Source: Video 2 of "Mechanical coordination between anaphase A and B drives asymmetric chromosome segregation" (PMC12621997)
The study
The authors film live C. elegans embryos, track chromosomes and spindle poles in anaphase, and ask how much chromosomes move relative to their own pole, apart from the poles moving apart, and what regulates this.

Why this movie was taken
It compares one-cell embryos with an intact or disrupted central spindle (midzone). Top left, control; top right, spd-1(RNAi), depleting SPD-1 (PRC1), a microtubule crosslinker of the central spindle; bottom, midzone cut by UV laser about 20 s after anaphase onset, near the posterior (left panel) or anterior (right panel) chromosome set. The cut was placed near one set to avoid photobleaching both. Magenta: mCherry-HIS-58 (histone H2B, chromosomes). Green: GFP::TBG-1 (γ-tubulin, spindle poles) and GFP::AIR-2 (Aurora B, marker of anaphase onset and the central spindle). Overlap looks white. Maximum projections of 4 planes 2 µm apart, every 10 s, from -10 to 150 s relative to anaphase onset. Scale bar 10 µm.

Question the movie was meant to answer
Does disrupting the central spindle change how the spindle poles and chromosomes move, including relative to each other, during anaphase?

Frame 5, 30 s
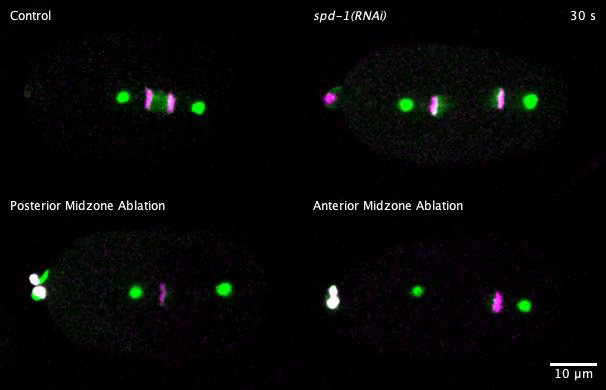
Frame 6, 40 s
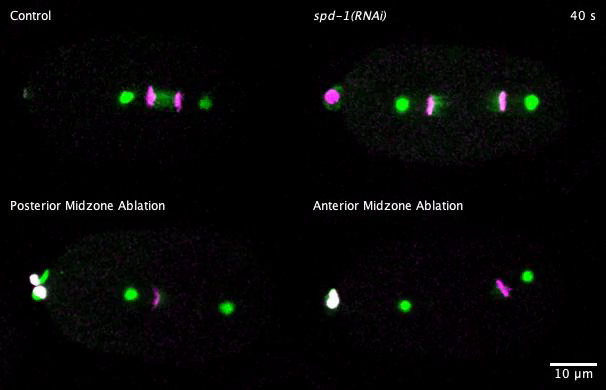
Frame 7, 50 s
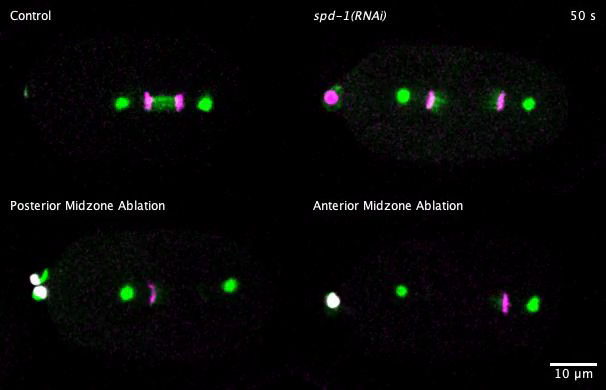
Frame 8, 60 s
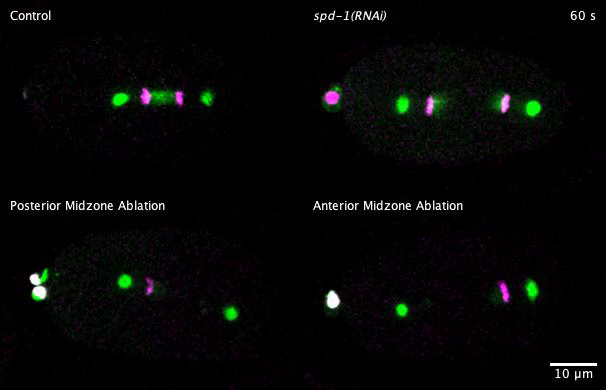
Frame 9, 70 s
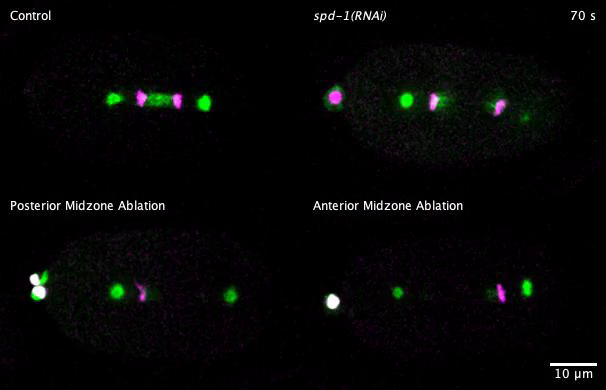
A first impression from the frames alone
Only the anterior control chromosome set approaches its pole and then recedes. Frames: by the notes' measurements the anterior pole–set distance falls to about 5.2–5.5 µm at 30–60 s and rises to about 6.6 µm by 150 s, while the posterior stays near 5.6–5.9 µm. The reversal happens while AIR-2 bridges the midzone. Established: cortical pulling is stronger posteriorly, so simple tension would predict the posterior half to stretch more. Inference: the anterior half may be more compliant, or the midzone may hold the anterior set back, or the anterior γ-tubulin centroid moves outward as the centrosome deforms. The notes report a similar pattern in a second control embryo, which makes a single odd cell less likely.

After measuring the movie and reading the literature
Front chromosomes approach their pole, then drift away
In a normal one-cell worm embryo both chromosome sets first move closer to their own spindle pole, and then the front set drifts back from its pole while the rear set hardly moves, a pattern the authors themselves measured and reported in 16 embryos.

Tests that could not be run come first. A centriole marker, a midzone cut after 60 s, and 3D coordinates for this embryo are all missing, so the cause of the recession is untested here. One test went against the finding: continued anterior recession to 150 s appears in 1 of 2 control zygotes, because Video 1 plateaus after about 70-90 s.

As the worm zygote divides, cortical forces pull its spindle poles apart. The question is whether chromosomes also move relative to their own pole. In the control panel both sets do: the anterior distance falls from 6.75 to 5.24 µm and the posterior from 6.86 to 5.65 µm within 50 s. "Only the anterior set approaches" is therefore wrong. The return is one-sided: anterior +0.0114 ± 0.0008 µm/s from 40 to 150 s, posterior -0.0004 ± 0.0006.

The γ-tubulin marker changes shape, as is known, so I tested whether this could produce the result. The anterior pole does not widen significantly after 40 s (+0.0011 ± 0.0014 µm/s), yet its inner-edge distance rises at +0.0120 ± 0.0012. Widening does not explain the recession. One measurement disagrees: a low-threshold inner edge stays almost flat to 110 s. The posterior pole narrows, and measured from its inner edge the posterior set recedes weakly (+0.0029 ± 0.0014), so flattening may exaggerate the anterior-posterior difference.

Where the midzone is disrupted, 4 of 4 measurable sets in three embryos keep approaching their pole. In one dissociated AB cell both halves lengthen equally.

The paper reports this as a main result: biphasic displacement, larger anteriorly, in 16 zygotes tracked in 3D and three further strains. Late speeds read from Fig. 1E, about +0.010 and +0.004, are close to mine over 50-100 s (+0.0109 and +0.0027). Depleting PAR-2, PAR-3 or GPR-1/2 removes the asymmetry; midzone disruption removes the reversal. Fig. 1A looks like this same embryo and is not independent support. Fig. S3 adds no late zygote data.

A general need for the midzone is supported; a specific anterior tether or a softer anterior half is not tested. The authors infer unequal cortical pulling and leave the reversal's mechanism open.

What is left as new, 100-150 s and the shape check, is small and rests on one embryo. The finding is real in corrected form, and already published.

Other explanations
1. Pole-marker deformation. For: opposite shapes in checks and in PMC5829501; low-threshold inner edge nearly flat to 110 s. Against: anterior width is not significantly rising from 40 to 150 s while the half-maximum inner-edge distance is; posterior narrowing occurs equally in the spd-1 and anterior-cut embryos without recession. The three other strains in Fig. S1 show the pattern, but all use TBG-1 too. Sole cause of the anterior recession about 4%; a contributor to the size of the anterior-posterior difference about 50%, chiefly through posterior flattening. Needs a centriole marker; cannot be run.

2. The midzone holds the anterior set back. For: no recession without a midzone. Against: disruption removes tension generally, and the posterior is bridged as well. Needs a cut after 60 s; cannot be run. About 25% as a specific anterior tether.

3. A more compliant anterior half-spindle. Not separable here from unequal control of microtubule length; needs a force measurement. About 25%.

4. Tilt or projection (4 planes, 2 µm apart). A common tilt would shorten both halves; the paper uses 3D distances from the same plane spacing. About 2%.

5. Single odd embryo. Excluded for the phenomenon (n=16); quite possible for the flat posterior and the 100-150 s climb (1 of 2).

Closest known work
PMC12621997 (source, opened) is the nearest: same markers, biphasic movement, larger anterior amplitude, same perturbations. It differs only in that plots end at 100 s and the posterior mean recedes slightly. Left as new: the 100-150 s behaviour (1 of 2 embryos) and a check on centrosome shape.

PMC5829501 (opened, passages): anterior PCM deforms roughly isotropically, posterior along the embryo's short axis; pulling about 1.5-fold stronger posteriorly. Same pole-shape asymmetry; no chromosome-to-pole distance in the passages read.

PMC7147112, PMC6684319, PMC13643532 (not opened, abstracts): centrosome deformation, disassembly and flattening.

PMC10634869 (not opened, abstract): KLP-19 and midzone microtubules in C. elegans anaphase. 

PMC7101234 (not opened, abstract): simultaneous anaphase A and B in spermatocyte meiosis.

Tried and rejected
My earlier idea that anterior pole widening inflates the late recession was weakened by a check (width slope +0.0011 ± 0.0014 against distance +0.0120). A check's first edge measurement gave no control values before 20 s; a check fixed this along the spindle axis. Edges taken in x alone are noisy when the spindle rocks. In a check the spd-1 posterior value at 70 s (12.34) was a missed dim pole; posterior values in the posterior-cut panel and all anterior-cut values were segmentation failures, as were a check's anterior-cut values. Checks replaced those that could be measured; the bleached set in each cut embryo cannot be. A check drops spd-1 70 s. Merging the third cyan object in Video 1 frames was rejected because it jumped by 7-11 px from adjacent frames. In Video 4, frames with midzone AIR-2 taken for a pole were dropped, after a script error; in-embryo P1 gave too few valid frames.

